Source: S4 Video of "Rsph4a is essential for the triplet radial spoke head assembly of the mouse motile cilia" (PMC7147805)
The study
The authors ask what Rsph4a does in mouse motile cilia. Its human counterpart is a radial spoke head gene mutated in some patients with primary ciliary dyskinesia. They compare wild-type and Rsph4a knockout mice by live imaging of cilia in trachea, brain ependyma and oviduct, cryoelectron tomography and immunofluorescence.

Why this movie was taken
It records living ependymal cilia (brain) of an Rsph4a knockout mouse; a separate movie shows wild type. Tissue was dissected at postnatal day 21 into culture medium and placed under a cover glass. Single panel, transmitted halogen light, 60x water-immersion objective, high-speed camera; no fluorescent marker, so grey levels are only optical contrast. Capture was at 500 frames/s; the file has 500 frames, about 1 s if none were skipped (not stated), and is described as 20 frames/s, presumably playback speed. The stated pixel size is 0.082 µm, but whether it holds for this small file is unsure. No scale bar or clock is visible. A black dot and a small ring appear in the frames; the paper does not explain them.

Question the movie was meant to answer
How do ependymal cilia move in an Rsph4a knockout mouse?

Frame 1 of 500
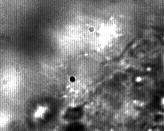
Ependymal cells line the brain ventricles, and each carries a tuft of motile cilia that normally beat back and forth in a shared plane to push cerebrospinal fluid along the wall. Inside each cilium, nine doublet microtubules surround a central pair. Dynein arms slide the doublets past one another, and radial spokes reach from the doublets toward the central pair, helping decide which dyneins pull and when, so that the bend stays planar. Rsph4a belongs to the spoke head, the part facing the central pair. In people with RSPH4A mutations, airway cilia can lose the central pair and swing in circles, so the knockout tests whether mouse brain cilia still beat, and along what path.

Here the tissue appears to form the textured mass bounded by an oblique edge, with medium in the smoother region beyond it. The fine flecks and short streaks in front of that edge are probably ciliary tufts, partly out of focus and lit only by transmitted light; single shafts cannot be followed with confidence. A still frame cannot distinguish beating from paralysed cilia. In other work, wild-type ependymal cilia beat at tens of hertz, so 500 frames per second should sample each cycle many times. The compact round particle lying beyond the edge may later report flow, if it floats freely.

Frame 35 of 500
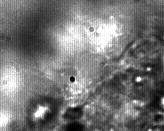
The knockout ependymal cilia are moving, so losing Rsph4a has not paralysed them. Over about 68 ms the flecks and streaks in front of the tissue edge rearrange from one sampled moment to the next, roughly 11 ms apart, while the tissue behind them keeps its shape. That rules out drift of the whole preparation. Passive jostling is less likely at this speed, so dynein is probably still sliding doublets and bending the shafts without a complete spoke head.

One bright point stands off the edge of a second, farther tuft. It holds its place for about 40 ms, then dims, stretches into a short streak and moves back toward that tuft by the end. It is probably a ciliary tip, first seen nearly end-on and then tilting as the shaft swings in, which could happen in either a circular or a tilted planar beat. Individual shafts cannot be followed through a cycle, so path and frequency remain open.

The dark round particle has not moved, so, contrary to my earlier suggestion, it gives no reading of flow here and may be stuck or lie in the optics.

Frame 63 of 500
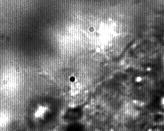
The knockout cilia keep bending, and one group can now be partly followed. Beyond the main tuft, a diffuse bright patch fades, then reappears about 28 ms into the interval as a sharper tip farther out. It draws partly back within about 10 ms and extends outward again, ending as a thin oblique streak. This is probably a cilium, or several aligned ones, swinging through the focal plane, with dynein sliding still being turned into bends and partly reversed.

The reversal does not yet show a planar stroke, because a rotating shaft seen from the side would also appear to move out and back. The changing sharpness suggests movement in depth, which fits rotation or a tilted planar beat.

Nearer the tissue, the tuft's spread of flecks and streaks gathers into a more compact patch, so its cilia are probably regrouping or overlapping differently. The epithelium behind holds still, which again argues against drift. Beat frequency remains unresolved.

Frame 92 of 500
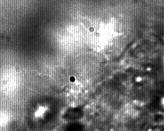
The knockout cilia go on bending, and now point in different directions at successive moments, which would fit a swinging or rotating shaft but does not yet prove one. The oblique streak sharpens into a longer line about 10 ms into the interval, then blurs into a diffuse patch within another 10 ms. By about 40 ms a short streak with the opposite tilt stands closer to the dark particle, stays nearly in place for some 10 ms and fades, while faint thin lines appear farther out. One cilium could have swung to a new angle, or different cilia could have entered focus in turn.

The main tuft stays compact for roughly the first 30 ms, then loosens into separate flecks, so the regrouping seen earlier is reversible. Its cilia are probably bending out of step, or moving through different depths. Without complete spoke heads, dynein switching may be less constrained to one plane, but these frames cannot separate that from a tilted planar beat.

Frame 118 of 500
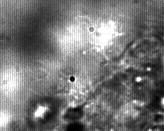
The knockout cilia are still bending, but one movement can fill most of this 52 ms interval. Beside the dark particle, a short streak at the tuft's edge, probably one shaft or a few in step, shifts outward over about 18 ms, shortens to a spot, and lies against the particle about 34 ms in. Similar streaks are back near the starting side within another 10 ms, but the group regains its starting pattern only partly and then loses it again, so this is too weak a repeat to give a beat rate.

The farther tuft gives a clearer movement. A bright point emerges at its edge and travels steadily outward, ending about where a point stood when the recording began. That earlier point drew back into the tuft and this one came out of it, so both are probably the same ciliary tip, and a particle carried by flow is less likely. One round trip would then take roughly 0.2 s, near 5 per second, well below the 28 per second measured in rat ependyma at 30 °C (PMC3555703). Meanwhile the outer patch spreads into faint lines and blurs. Dynein-driven bending therefore persists without Rsph4a, apparently slowed, but its coordination and plane remain unsettled.

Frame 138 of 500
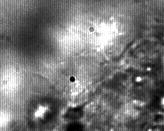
The knockout cilia keep bending, and the bright point at the farther tuft's edge now looks clearly like part of a cilium. After its outward travel it almost stops for about 14 ms while dimming, then within about 6 ms a thin oblique streak joined to the tuft takes its place. One shaft seen nearly end-on and then from the side would look like this, though a neighbour entering focus could too. Tilting through depth fits either rotation or an inclined planar stroke.

Nearer the tissue, the main tuft draws from separate flecks into a compact patch reaching toward the dark particle. Farther out, faint lines blur, sharpen into a short wedge, and end as a long thin line, probably a shaft lying in focus. The groups change at different moments, suggesting dynein-driven bending that is poorly synchronised between them. No group completes a full cycle in these 40 ms, as expected if a cycle takes about 0.2 s.

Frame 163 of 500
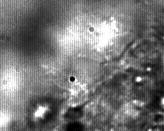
The knockout cilia give their clearest stroke so far: a smooth sweep in one direction, followed by a faster change. Beyond the main tuft, a streak that is probably one shaft or a few aligned ones slides toward the dark particle for about 26 ms, flattening its tilt as it goes. Within the next 8 ms a longer, steeper streak lies back on the outer side, then breaks into a diffuse patch. This could be a quick return, or another cilium coming into focus.

Over the same 26 ms, a bright point outside the main tuft travels the same way and merges into the tuft, which later shows a thin line at that edge. The point is probably a ciliary tip, though a drifting particle is possible. Neighbours may thus move together at times, which tempers my earlier reading of poor synchrony.

Dynein-driven bending therefore remains ordered enough for a sustained sweep without Rsph4a. The changing tilt fits rotation, but an ordinary bend also changes a shaft's angle, so the path remains unresolved.

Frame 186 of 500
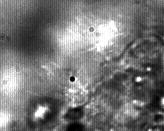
The knockout cilia show one slow excursion coming to its end at the farther tuft. The shaft that had reached out from its edge bows into a shallow arch and draws most of the way back within these 46 ms. Counting from the point's first emergence near frame 88, the excursion has lasted about 0.2 s, so it again suggests roughly 5 beats per second. The tip went out mainly as a compact point and returns as an arched shaft, with the way back running slightly farther from the dark particle. Such a difference between the two legs suits a narrow loop, but the separation is close to the limit of what can be seen, and a planar stroke with differently bent halves could also give it.

The thin line at the main tuft's outer edge, probably one shaft, stands up more steeply within 8 ms, then dims to a short segment. A bright spot lies against the dark particle about 24 ms in, and faint streaks appear on the particle's other side near the end. Farther out, a streak slides away from the particle for roughly 20 ms, slows, then starts back, but the group regains only a weak likeness of its starting pattern. The main tuft has loosened into scattered flecks, so its cilia probably differ in phase or depth.

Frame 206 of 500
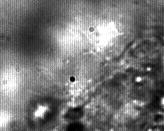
The knockout cilia keep moving, and one at the main tuft's tissue-facing edge returns to a place it held before. A bright point there is distinct about 14 ms into the interval and stays for the next 26 ms. A similar point stood in the same place around frame 102 and dimmed by about frame 150, so this is probably one tip or shaft returning, about 0.2 s later. Holding still for part of a cycle suits a pause at a stroke's end, although a shaft seen end-on during a rotation would also stay put for a while.

Its neighbours do not pause with it. At the farther tuft's edge, the shaft finishes drawing in and a new point starts to emerge in the last 10 ms or so, probably the next excursion. On the outer side of the dark particle, a short streak shrinks to a spot within about 6 ms, probably as a shaft tilts. The outer group gathers into a compact patch by about 14 ms, then dissolves into faint, nearly parallel lines. Dynein-driven bending continues, slow and with timing that differs between cilia.

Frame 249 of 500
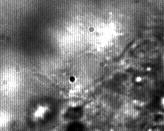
The knockout cilia are still beating, and the farther tuft makes another slow excursion. At its edge facing the dark particle, the new point travels outward for about 40 ms, holds near its farthest place for some 30 ms, and only starts back in the last 15 to 20 ms as a short streak. A separate spot farther out moves toward the tuft over much of the same time, probably the tip of another cilium. The excursion is unfinished after 86 ms, so this cilium is beating at well under 12 per second.

The bright point at the main tuft's tissue-facing edge lasts about another 55 to 60 ms before dimming. Because it has come and gone before, it is more likely a slow cilium than stuck material.

On the farther tuft's opposite side, a point joined to it by a faint stem rises out of the tuft over roughly 45 ms, then almost holds. This is probably one shaft swinging outward. Dynein-driven bending without Rsph4a is therefore slow, and its phase differs between cilia on the same stretch of tissue, though the beat plane remains unresolved.

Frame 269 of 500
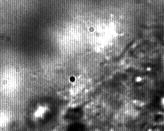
The knockout cilia still bend, with neighbours at different stages of slow movements. On the tissue-facing side of the dark particle, a bright spot appears within about 6 ms and lengthens into an oblique streak that reaches farthest about 26 ms in. It has shortened by 34 ms and remains short at the end. This is probably one shaft, or a few in step, tilting into and then out of the focal plane, either during a swing or in one part of a rotation. The main tuft spreads toward the tissue over the second half, so its cilia are also moving.

At the farther tuft's edge facing the particle, the short streak draws back into the tuft by about 28 ms. That ends an excursion of roughly 0.13 s, faster than the previous one of about 0.2 s, so even one place on the tissue does not keep a fixed rhythm. On that tuft's opposite side, the stemmed point stays out and sinks only slightly, and a short projection on its tissue-facing side hardly shifts. The point was seen rising from the tuft, so it is probably a cilium in a slow phase, not stuck material. Losing Rsph4a may thus affect cilia unevenly, but mounting damage could too.

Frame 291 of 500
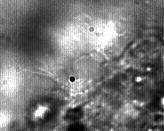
The knockout cilia now show their bends most directly, because several long shafts come into focus. From the farther tuft's edge facing the dark particle, a bright point and a thin curved line emerge by about 14 ms, stay in view, and end longer, with the free end nearer the particle. This is probably one cilium, or a few in step, holding a bend as it swings, as expected if dynein still slides doublets on one side more than the other. It comes out where the earlier excursions did, about 0.15 s after the last one began.

On the particle's medium side, a bright spot with a faint line appears by about 22 ms and moves toward the main tuft, giving way to two long, nearly parallel lines. These are probably neighbouring shafts tilting into focus together, so some cilia share a direction even without Rsph4a.

The farther tuft's stemmed point sinks back into the tuft by about 28 ms, so it was a moving cilium, out for roughly 0.14 s. A different, thinner thread on the tuft's tissue-facing side lengthens and turns up, probably a neighbour. A planar or rotating path remains possible.

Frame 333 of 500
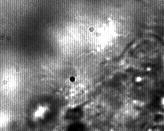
The knockout cilia keep moving slowly and without one shared rhythm. On the dark particle's medium side, the two long shafts give way to one shorter oblique streak by about 20 to 28 ms and a diffuse patch by 42 ms. Several faint, nearly parallel lines return at the end, about 84 ms in, but in a different arrangement. This group has therefore not completed a cycle in that time, unless its path carried it out of focus.

From the farther tuft, the curved line and the bright point at its base keep their place for about 60 ms, then draw back toward the tuft, leaving a straighter oblique line. One shaft may have unbent as dynein activity switched sides, though a neighbour could have replaced it. As before, the shaft lingers at its farthest place and then returns faster. That tuft's upturned thread barely changes throughout. Meanwhile, spots beside the particle extend into a faint streak and then vanish. Dynein-driven motion thus looks uneven between cilia; the beat plane remains unresolved.

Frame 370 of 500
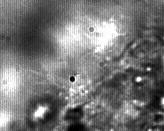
The knockout cilia are still bending, and one now shows its shape well enough to suggest a travelling or unfolding bend. On the dark particle's medium side, the faint lines give way within about 12 ms to a kinked line: a shallow outer streak, then an oblique stretch running back to the main tuft. Over the next 38 ms the streak shrinks to a spot and becomes a steeper streak at nearly the same place. By the end, a long, faint line reaches farther into the medium. This is probably one shaft bending sharply partway along and then straightening or tilting in depth, though successive neighbours could mimic it.

The oblique line at the farther tuft's edge draws back and fades by about 24 ms and stays in for the remaining 50 ms. That ends another slow excursion, begun near frame 272, and the cilium then seems to wait before the next, as it did around frames 41 to 85. That tuft's thread only flattens slightly. Dynein-driven bending persists without Rsph4a, but its plane remains unresolved.

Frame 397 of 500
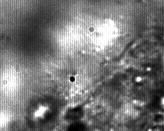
The knockout cilia keep beating, and the farther tuft begins another of its repeated excursions. A bright point has separated from its edge facing the dark particle about 26 ms in and travels steadily outward for the remaining 28 ms, much as one did around frame 118. Points or shafts have now come out at this place repeatedly, and the last two emergences lie about 0.2 s apart, so this is very probably one ciliary tip, or neighbours in turn, beating about 5 times per second. Between excursions the cilium was drawn in or out of view, so it had not necessarily stopped.

On the particle's medium side, the long faint line steepens slightly and sharpens by 26 ms, with a bright spot at its inner end. Within 10 ms it is gone, and nearly parallel streaks lie closer to the main tuft, breaking into short pieces by the end. Probably a slow swing gave way to a faster one, though other shafts could have entered focus. The farther tuft's thread holds nearly still until it thins at the end, so activity remains uneven. The beat plane remains unresolved.

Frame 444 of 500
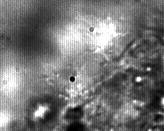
The knockout cilia keep bending, and the farther tuft now shows what its travelling point probably was: the tip of a cilium. The point moves slightly farther out over the first 16 to 20 ms. By 32 ms an oblique streak runs from its place toward the tuft, then becomes an arched line joined to the tuft and drawing back, shallow by about 62 ms. It fades by 78 ms and is gone at the end. A shaft tilting into focus, bending and swinging in again would give this order, although neighbours could contribute.

From the point's first emergence near frame 370 the excursion lasted about 0.14 s, and with the pause before it the full cycle is near 0.2 s. The cilium again goes out as a point and returns as an arch lying slightly farther from the dark particle, as in the earlier excursions. The repeated difference between the two legs favours a narrow loop tilted in depth, as expected if switching is not confined to one plane, but does not prove it.

Another thin shaft on that tuft's tissue-facing side appears by 32 ms and stays for about 60 ms, barely moving. On the dark particle's medium side, faint streaks gradually give way to spots nearer the tissue. Activity thus remains uneven without Rsph4a.

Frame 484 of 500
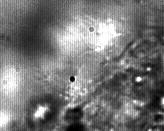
The knockout cilia keep moving, but this interval shows how slow some of them are. On the dark particle's medium side, a bright spot holds nearly the same place from about 14 to 66 ms, then blurs into a faint patch, while its neighbour fades within 40 ms. It is probably a tip or steeply tilted shaft that bends little before leaving focus. Two spots at the main tuft's edge barely shift for all 80 ms, so they may be stalled cilia or stuck material.

Others change more. The farther tuft's thread shortens over roughly 26 ms and stays short, and the thin shaft I described as barely moving fades, so both are probably slow cilia tilting through depth. Beside the particle, toward the tissue, a spot returns by about 54 ms and persists. It lies where spots came and went around frames 102, 205, 280, 360 and 419, so a cilium there is probably still beating slowly and irregularly, about six times per second. At the farther tuft's edge facing the particle, no new excursion follows the last. Dynein-driven bending without Rsph4a thus looks uneven, with slow, loosely repeated cycles and no shared rhythm. Rotation and tilted planar beating still fit.

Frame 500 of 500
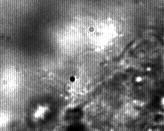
The knockout cilia are still bending as the recording ends, but mostly slowly. Beside the dark particle on its tissue-facing side, a faint oblique streak, probably one shaft or a few in step, strengthens within 6 to 10 ms and fades by the end, as if tilting through focus. The recurring spot nearer the tissue dims over the last 10 ms and disappears, as a ciliary tip would and stuck material would not. On the medium side, the faint patch sharpens into separate spots. The farther tuft's short thread keeps its place until its end looks detached, probably as the shaft tilts in depth. The two spots at the main tuft's edge still barely shift, which strengthens the reading of stalled cilia or stuck material.

Across about one second, Rsph4a loss leaves dynein able to bend cilia, but slowly and unevenly: the cilia whose movements recur do so about 5 to 6 times per second, each on its own schedule. The repeated excursions at the farther tuft suit a narrow loop, but without a clearly traced closed path this movie alone cannot establish rotation.

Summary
Ependymal cilia bend when dynein slides their doublet microtubules. Radial spokes, topped by heads that include Rsph4a, help switch dynein activity between sides, which normally keeps the beat planar. In this knockout tissue, cilia moved throughout about 1 s while the epithelium behind them held still, so dynein probably still bends shafts without Rsph4a. The movement is slow. At the farther tuft's edge, a tip came out and drew back five times, standing farthest out near 0.02, 0.24–0.33, 0.46, 0.6 and 0.81 s (frames 8, 120–163, 230, 300–315 and 407). A full cycle took about 0.2 s on average, with wide variation. A stemmed point on the tuft's other side was out from about 0.43 to 0.56 s (frames 215–283), and a spot at the main tuft's tissue-facing edge came and went five or six times. These cilia kept different timings. Near 0.58 s (frame 291) long, nearly parallel shafts came into focus, and by 0.74 s (frame 370) one appeared kinked. By the end many cilia shifted only slowly, and two spots barely moved.

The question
This movie answers the question partly. Knockout ependymal cilia are motile, but slow and irregular: movements recur about 5 to 6 times per second at three places, and no shared beat frequency stands out. In the study's wild-type ependymal recording, most moving places share a clear beat near 27 per second, assuming the same capture rate, which agrees with 28 per second in rat ependyma at 30 °C (PMC3555703). Wild-type patterns lose half their likeness to themselves in about 4 ms; the knockout's take about 24 ms. One movie of each genotype cannot exclude differences in temperature or tissue condition. The path is only hinted at. In each of the five excursions (frames 1–41, 88–199, 199–263, 272–343, 370–440) the cilium was farthest out as a point or extended shaft and came back as a streak or arch on a slightly different line, always displaced to the same side. That favours a narrow loop, but the separation is near the limit of the image, and a planar stroke with differently bent halves could look similar.

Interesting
The slowing may come from losing spoke heads. A review reports that Rsph4a knockout mice lack the heads of all three spokes, and that patients' RSPH4A airway cilia beat at about 4.7 per second with rotational movement (PMC9915723). Dynein switching may therefore take longer when spokes cannot meet the central pair. I am fairly sure of the slowness and less sure of its cause. Measuring many cells of both genotypes at one controlled temperature would test it.

The repeated one-sided offset of the farther tuft's cilium (frames 163–199 and 397–440 show the return best) may be rotation seen from the side. Mouse ependymal cilia without the spoke-head protein Rsph9 show irregular rotation and lower amplitude (PMC7382491). My confidence is low to moderate. Viewing the tufts from above, or tracking labelled tips in three dimensions, would test it.

Neighbouring cilia differ in activity. The farther tuft's thread shifted little for long stretches (frames 295–345) while others swung, and two spots at the main tuft's edge stayed put (frames 444–500). Spoke loss might leave cilia near a threshold for beating, but damage or mounting could do the same. Tracking single cilia, then staining the same cells for spoke and central-pair proteins, would test it.

